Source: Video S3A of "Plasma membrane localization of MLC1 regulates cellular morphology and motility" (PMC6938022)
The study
The authors ask what MLC1, a membrane protein of astrocytes that is mutated in a childhood white-matter disease (MLC), does in cells. They change its level or use patient mutations in COS-7 cells and cultured mouse astrocytes, and examine cell shape, movement and the actin cytoskeleton.

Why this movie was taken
It is the control of a pair. Primary astrocytes from the cortex of newborn C57BL/6 mice were transfected with a scrambled shRNA (shScr), which is not meant to lower Mlc1; the partner movie uses an shRNA against Mlc1. According to the matching figure, the cells express GFP-LifeAct (green), which labels filamentous actin. Brightness also depends on how much each cell expresses, and cells without the label are not seen. Single panel, 12 frames per hour (one every 5 min), printed clock from 00:00 to 24:00 (hours:minutes). Scale bar 25 µm.

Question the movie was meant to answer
How do the shape, edges and actin structures of astrocytes with normal Mlc1 behave over a day in culture?

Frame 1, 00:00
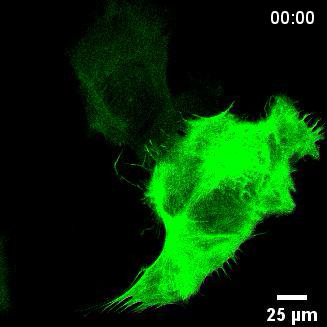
Cultured cortical astrocytes shape themselves with filamentous actin, which GFP-LifeAct reports here. In crawling cells generally, branched actin pushes out flat lamellipodia, parallel bundles form filopodia, and myosin-driven contractile bundles pull between adhesions to the dish. The balance of protrusion, adhesion and contraction sets shape and movement. MLC1 is a membrane protein, so the study asks whether its level shifts that balance; this scrambled-shRNA culture should show the behaviour with normal Mlc1.

At the start, the strongly labelled astrocyte material is well spread and anchored, but irregular and polarised. One end narrows into a tapered process whose tip splits into parallel actin-rich fibres, probably attached to the substrate and either left by retraction or holding the end under tension. The smoothly concave edges, one outlined by an actin cable, suggest contractile pull between adhesion points. The opposite end is broad and lobed, with finger-like spikes that could be filopodia or retraction fibres; one frame cannot tell. Curled filaments inside may be dorsal ruffles. Two large actin-poor ovals could be nuclear regions, so this may be two overlapping cells or one binucleate cell. A neighbour, dim probably because it expresses little reporter, lies close to thin fibres from the bright cell, so contact is possible.

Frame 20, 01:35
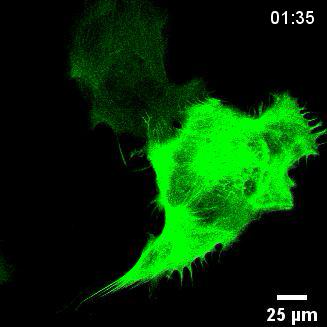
The strongly labelled astrocyte material is remodelling in place: it withdraws along the flanks of its tapered process while pushing out on the side facing its dim neighbour. The process narrows gradually over the 95 minutes and its tip fibres draw together into a tight bundle, but their ends move outward by roughly 15 µm. The fibres are therefore probably growing or being pulled at their ends, while actomyosin draws the less anchored flanks inward. A second dim cell, lying well beyond the tip, withdraws the same way, though no contact is visible. Along the outer flank, the spikes lengthen as the edge between them recedes into concave arcs, so these at least are mostly retraction fibres rather than newly extended filopodia.

On the neighbour side, the cable-lined concave edge gives way to a lobe that advances nearly 15 µm with a fringe of short spikes, probably driven by actin polymerisation. The neighbour's adjoining lobe becomes more distinct but draws back by almost 20 µm after about 00:50; overlap looks likely.

Inside, bundles fan from a dense actin focus across one of the actin-poor ovals. The curled filaments now border rounded actin-poor spaces, which makes macropinosomes or vacuoles as plausible as dorsal ruffles.

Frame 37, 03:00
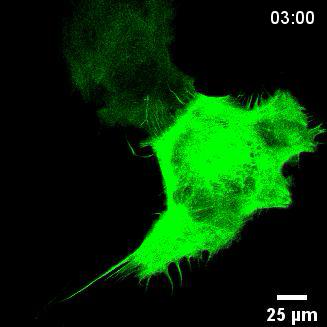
The strongly labelled astrocyte is now mainly drawing itself in, with contraction outweighing protrusion. Its cytoplasm gradually leaves the tapered process, whose broad base becomes a blunt edge trailing one dominant actin cable and finer fibres. The cable's far end keeps moving outward, by another 15 µm or so, so the cable is lengthening at both ends: the body retreats from it while its tip probably grows or is pulled. The spikes on the outer flank persist as curved strands, fitting retraction fibres.

The lobe that had advanced toward the neighbour stops at once: by about 01:55 its spiky fringe gives way to a taut, smooth edge, probably as actomyosin tension replaces local protrusion. The neighbour's adjoining lobe draws back by about 15 µm more. Thin fibres remain over the dim neighbour, but whether they link the cells is unclear.

Inside, the fanned bundles fade and one actin-poor oval shrinks toward a crescent around the bright centre. Such reshaping makes my earlier nuclear reading less likely; these are probably thinner or actin-poor cytoplasm, so they are poor evidence for two nuclei. The small rounded spaces persist but rearrange.

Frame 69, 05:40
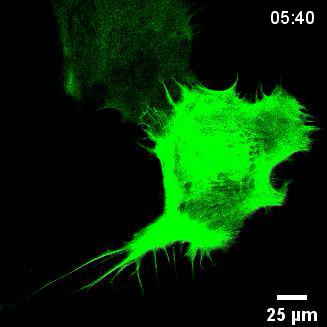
The strongly labelled astrocyte keeps withdrawing the cytoplasm of its former process, and contraction is spreading around its margin. The rear gradually pulls toward the body, with cytoplasm compacting into a dense actin-rich band and concave arcs between lengthening fibres; branched strands at the receding edge again fit retraction fibres. Elsewhere, arcs deepen between pointed anchors, especially in the far-side notch, probably where actomyosin pulls between adhesions.

The long tail fibre goes on lengthening against this retreat: its visible end shifts sideways and reaches more than 20 µm farther out as the fibre bows. It may be growing, or its tip may be attached to another, moving cell.

Facing the neighbour, the taut edge persists as an arc between pointed corners, while the margin beside it turns spiky, with a fan of fine filaments. The dim neighbour remodels too: its near edge draws back into arcs while its outer side widens, and lengthwise fibres and a corner actin focus become clearer. Whether contact triggers this is uncertain.

Inside, the crescent narrows to a slit, and fine parallel bundles cross the remaining actin-poor region.

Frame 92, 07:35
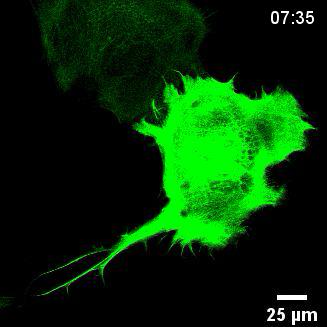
The strongly labelled astrocyte draws its blunt rear out into a slender process, so withdrawal now gives way to extension along this axis. The side fibres gradually shorten or disappear as the flank recedes into a deep arc, and the lower strands merge into one cable reaching roughly 30 µm farther out. Contraction probably narrows the flanks while the process stretches or grows along its axis. Dim labelled material near its far end makes attachment to another cell more plausible, though contact is unresolved.

Facing the neighbour, the filament fan consolidates into a stout actin-rich arm, while an adjacent concave edge fills forward. Protrusion is therefore active again locally, whereas the far-side notch stays about as deep as its flanking lobes shift inward together. The dim neighbour also spreads, replacing its scalloped near edge with a lobe as its corner actin focus and lengthwise fibres fade, fitting relaxed tension there.

Inside, the rounded spaces cluster into a honeycomb, favouring vacuoles or macropinosomes over ruffles.

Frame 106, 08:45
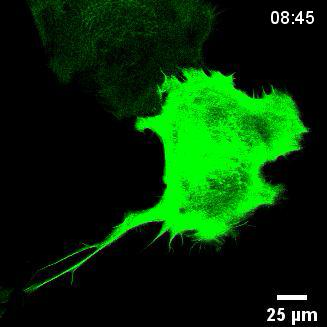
The strongly labelled astrocyte keeps stretching its tail outward while its body stays largely in place. The main cable reaches about 10 µm farther, and cytoplasm thickens the process near the body and fills the fork where the two cables meet. A side branch moves steadily outward by about 20–25 µm, more than the cable tip. The shaft itself is therefore probably being carried outward by cytoplasmic flow or a distal pull, as polymerisation at the tip alone would not move the branch. Dim labelled material still lies beyond the tip, without proven attachment.

Toward the neighbour, the arm stops advancing: its frayed tip gathers into a blunt knob while its base widens. The edge between arm and tail becomes one smooth arc, fitting tension between these two extensions. Just beyond the arm, the spiky margin advances slightly and takes in isolated-looking fibres. The far lobe draws back by a few micrometres.

Inside, the honeycomb breaks up, so its spaces are probably transient vacuoles or macropinosomes, though a focus shift could also hide them.

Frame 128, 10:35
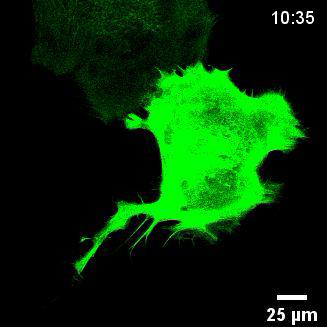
The strongly labelled astrocyte abruptly loses the far hold on its tail and pulls it in. The tip recoils by roughly 20 µm in the first 20 minutes, then shortens more slowly, for nearly 50 µm in all. That fast-then-slow course fits sudden release of a stretched process followed by actomyosin retraction. The dim material beyond the tip leaves view around the time of release, which favours, without proving, a moving cell having pulled on it. As length is lost, the cables gather into a thicker, blunt-ended shaft with only faint strands beyond, probably retraction fibres.

The cell meanwhile creeps toward its neighbour. The margin beside the arm fills forward, the arm advances about 10 µm again, and its tip splits into finger-like pieces on a narrowing neck. The opposite lobe draws back slightly and its notch widens. The dim neighbour extends its near lobe and outer side away, so contact could be guiding both cells. Along the underside, fibres persist as the edge recedes, again fitting retraction fibres.

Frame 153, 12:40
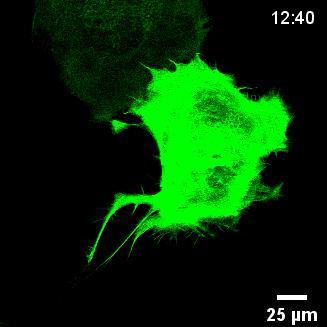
The strongly labelled astrocyte creeps toward its neighbour, with its leading and trailing sides now better coordinated. The margin beside the arm extends about 10 µm and bears fine spikes, fitting local actin-driven protrusion. On the opposite side, the lobe loses its pointed tip quickly, by nearly 10 µm around 11:15–11:40, then recedes slowly, probably because an adhesion let go. The body also withdraws below the notch, leaving branched strands that fit retraction fibres.

The arm's tip moves roughly 10 µm outward while its neck thins to a thread. As the neighbour's adjacent corner retreats in the same direction, that tip may be pulled or stuck to it, so its advance need not mean growth of the whole arm.

The old tail retracts more slowly now, thinning and bowing as its cytoplasm probably drains into the body. Beside it a side fibre lengthens steadily by roughly 40 µm toward the tail's former site, perhaps a new extension or a strand under pull. Fork gaps along the underside fill in, leaving a short spiky fringe.

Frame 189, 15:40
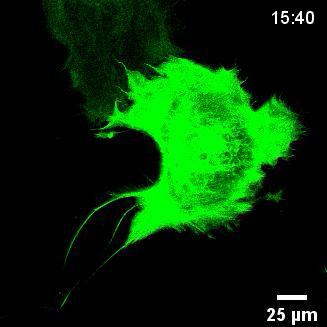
The strongly labelled astrocyte keeps advancing toward its neighbour while replacing its old tail with a new process. The spiky margin beside the arm extends roughly 20–25 µm, probably by actin-driven protrusion, and overtakes the arm's knob, which shrinks as its tether fades, so the old arm no longer leads. The dim neighbour narrows as its lengthwise fibres reappear, fitting renewed contraction.

The side fibre lengthens by about 40 µm until 15:00, while cytoplasm fills its base into a broad wedge. This favours a growing process over a passive strand. Its tip then swings about 15 µm sideways by 15:40, so it is not firmly anchored and may be pulled. The old tail stops shortening; it thins to a bowed thread whose end also swings sideways.

At the far side, a strand below the notch thins away, leaving an isolated actin patch, probably a retraction remnant. The lobe above re-extends by several micrometres after about 14:10, so spreading is not one-directional. Well beyond it, what is probably another labelled cell's edge appears from about 13:15 and recedes by the end.

Inside, rounded spaces multiply gradually into an arc beside the actin-rich centre, again fitting vacuoles or macropinosomes.

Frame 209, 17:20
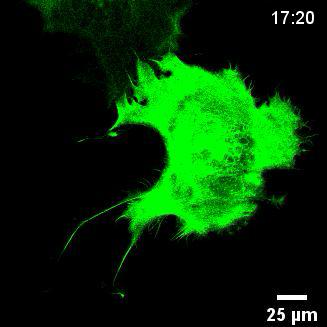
The strongly labelled astrocyte pauses its advance and reworks its attachments, as tension again outweighs protrusion on most sides. The new process does not resume growing: its tip continues the sideways swing begun after 15:00, sweeping some 50 µm more toward the cell's underside, fastest around 16:40–17:10, and its thread shortens while staying nearly straight. A strand under tension, with a slipping or dragged tip, fits better than growth. Its wedge-shaped base narrows as the underside draws into a deep arc crossed by fine retraction fibres.

The old tail loses its smooth bow and pulls into two straight segments joined at a kink, while its end barely moves. It has therefore probably caught on the substrate, at the kink as well as the tip.

On the neighbour's side, the margin withdraws several micrometres and gaps open between its spikes. The dim neighbour retracts its near lobe by over 20 µm, leaving thin fibres, possibly a contact response. The old arm's knob gains a thin strand reaching about 25 µm outward. The far lobe holds its ground and grows longer fine spikes, probably filopodia because its edge is not receding.

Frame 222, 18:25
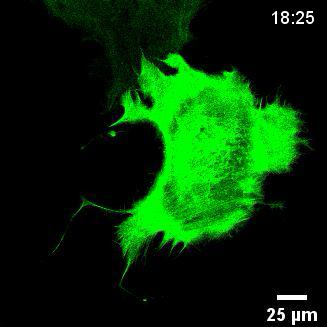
The strongly labelled astrocyte resumes protrusion on its underside, so the balance that favoured tension at 17:20 shifts back locally. Cytoplasm gradually refills the wedge-shaped base of the newer process, turning it into a broad, spiky foot, and the deep arc beside it moves outward by roughly 15 µm, probably by actin polymerisation between persisting adhesions. The thread beyond the foot bends sharply as its end keeps shifting sideways.

The old tail's kink moves steadily by nearly 20 µm, so my reading of it as caught on the substrate was wrong. Its root slides the other way as the adjoining flank recedes, and the bend sharpens into an apex, perhaps pulled by an unlabelled cell.

Facing the neighbour, the margin withdraws slightly and splits into pointed lobes, while the old arm's knob stays behind, fitting an adherent remnant. The dim neighbour shifts sideways.

Inside, the honeycomb fades and parallel bundles become clearer along the underside, though a focus change could contribute.

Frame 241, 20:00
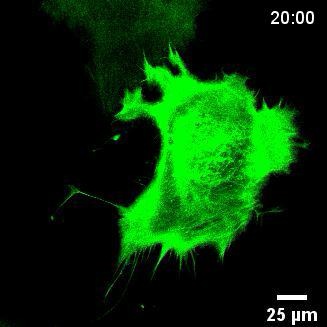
The strongly labelled astrocyte shifts its main protrusion to the underside while thinning its front toward the neighbour. The underside advances roughly 10 µm and fills the gap beside the foot. Its spikes lengthen outward with the edge, so these are probably growing filopodia rather than retraction fibres. From about 19:30 a new pointed corner emerges farther along. The foot's bent thread gives way to long, curved fibres, leaving its former end spot isolated.

The old tail's bend keeps moving outward by about 10 µm, its inner limb straight, fitting tension. Its outer limb shortens by over 20 µm, faster after 19:10, probably as its far hold slips.

Facing the neighbour, blunt lobes narrow into forked spikes around a rounding gap, while the dim neighbour broadens alongside; a contact response remains unproven. The far lobe recedes slightly.

Inside, the honeycomb returns. A growing actin-poor wedge separates the centre from an actin-rich band along the concave flank, possibly a contractile arc.

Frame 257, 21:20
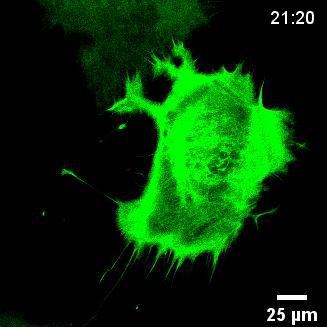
The strongly labelled astrocyte draws back the foot it had just built, so its underside advance does not last. The foot loses its spiky front and rounds up, receding roughly 15 µm while long fibres stay behind. One fibre reaches farther toward a dim labelled cell now entering nearby, perhaps pulled by it. The concave flank straightens as its actin band narrows and the actin-poor wedge widens, strengthening the contractile-arc reading.

From about 20:50 a dense band spreads from the far lobe along the adjoining flank, with a rounded front: either thick cytoplasm or another cell's edge.

The old tail's outer limb fades away by about 21:00, isolating its end spot. The former bend becomes a small actin-rich tip and moves outward nearly 20 µm while its thread thins, fitting stretching by a distal pull, though tip growth is possible. The old arm's knob also drifts about 10 µm, so it is not a fixed remnant; an unlabelled cell may carry it.

Facing the neighbour, the gap opens between two lengthening, spiky arms as the neighbour shifts sideways. The margin beyond them advances several micrometres, and a spike of about 20 µm grows from the notch after 20:25, probably a filopodium.

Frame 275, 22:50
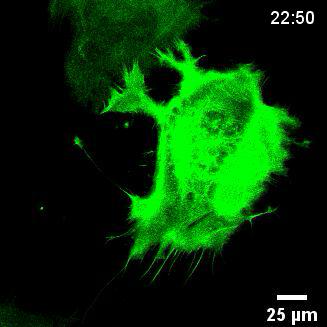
The strongly labelled astrocyte turns back toward its neighbour on one side while contraction thins its foot. The concave flank and foot recede by roughly 10 µm, leaving fine retraction fibres. Below the foot, however, a new pointed lobe extends about 10 µm along the long fibre from about 22:05, so retraction is not uniform. The rest of the underside draws back several micrometres between slender parallel fibres.

The dense band from the far lobe becomes a broad mass sliding over the actin-poor underside, its rounded front moving about 20 µm, mostly by 22:25. It lacks the body's honeycomb texture and has a sharp border, so a second, overlapping cell is now at least as likely as shifting thick cytoplasm. A straight cable now joins the persistent far-side strand, probably transmitting tension to an anchor.

The old tail's tip swings almost 30 µm toward the neighbour, faster at first, while its thread lengthens, again fitting an outside pull.

Facing the neighbour, the nearer arm broadens and advances almost 10 µm as the neighbour spreads alongside with clearer fibres. The notch spike vanishes as the adjacent margin advances, fitting a transient filopodium. The rounded spaces regroup.

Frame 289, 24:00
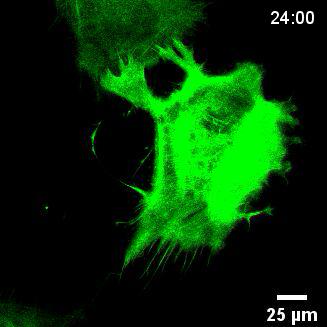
The strongly labelled astrocyte ends the day still remodelling, gathering its neighbour-facing protrusion into a compact fan while its foot withdraws. The nearer arm fills gaps between its spikes, and its outer corner swings over 20 µm as the neighbour's adjacent lobe retracts with clearer edge fibres. The arm may be following or pulled, and smooth arcs between it and the other lobes fit tension.

The foot thins to a spur, receding over 10 µm, and the long fibre beyond the lower lobe fades by the end. The underside also recedes between retraction fibres. The dense mass keeps widening and brightening until it covers the far flank from notch to strand, still sharply bordered, so a second cell remains possible.

The old tail's tip moves roughly 20 µm, now partly back toward the body, and its thread bows slack into an arc, so outward pull has probably eased. The old knob drifts the same way, favouring an unlabelled cell carrying both. The cable to the far-side strand disappears while the strand stays, so my tension-link reading is weakened.

Over 24 hours, this control cell repeatedly built and withdrew protrusions; its body centre ended about 35 µm from its start, half of that by 03:00 as the tapered end emptied. Comparison with the knockdown is needed to assign any role to Mlc1.

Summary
Actin assembly pushes an astrocyte's edge outward, adhesions hold it, and actomyosin tension pulls it back; local shifts between them reshape this cell. From 00:00 to 05:40 it mainly withdrew the cytoplasm of its broad tapered end, leaving retraction fibres, while its tip fibres reached steadily farther out and it protruded briefly toward a dim neighbour. By 08:45 the same end had become a long, slender tail. Its hold failed at about 09:00, when a recoil of over 10 µm in five minutes followed by slower shortening fitted release of tension. The cell advanced toward the neighbour until 15:40, as a new process grew beside the old tail; from 15:00 that process's tip swept sideways, and by 17:20 the advance had paused. Protrusion moved to the underside at 18:25–20:00, building a foot that withdrew by 24:00 while forked arms lengthened toward the neighbour. The body centre ended about 35 µm from its start, on the neighbour's side; half of that came by 03:00 as the tapered end emptied. Molecular causes are inferred, since only actin was labelled.

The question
The movie answers partly. This control astrocyte stayed well spread for 24 hours while changing shape continually, with modest movement of its body. It alternated advancing spiky margins (12:40, 20:00) with smooth concave arcs and retraction fibres (07:35, 24:00), often at the same time on different sides. Its actin formed a stretched tail (07:35), a possible contractile arc (20:00), and probable filopodia (20:00), which are hard to separate from retraction fibres. It may show two overlapping cells: from about 20:50 a sharply bordered dense mass slid from the far lobe over the flank. Saturated signal hides central structures. Mlc1 is not measured, so its role needs the knockdown and many cells.

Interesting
1. The arms follow the dim neighbour, whose lobes advance and retract alongside them (07:35–24:00). Contact may guide both cells. Confidence is low to moderate, because unlabelled cells are invisible. Labelling all membranes and ablating the neighbour would test whether the arms lose direction.

2. Other cells may pull on the thin processes. The tail recoiled within the same five minutes (08:55–09:00) in which dim labelled material just beyond its tip vanished. Later its tip and the old arm's knob both drifted (20:00–24:00), at the end in the same direction. Tip growth or passive drift remains possible for the later movements. Confidence is moderate for the recoil, low to moderate for the drift. Phase contrast would reveal a carrier, and cutting the thread would test for tension.

3. Rounded actin-poor spaces repeatedly cluster and disperse (clear at 07:35). They may be macropinosomes or vacuoles. I am fairly sure they recur, but unsure what they are, and focus shifts could contribute. Dextran uptake with z-stacks would separate these options; because silencing MLC1 in rat astrocytes caused vacuolation in earlier work (PMC4381631), the knockdown should be compared too.

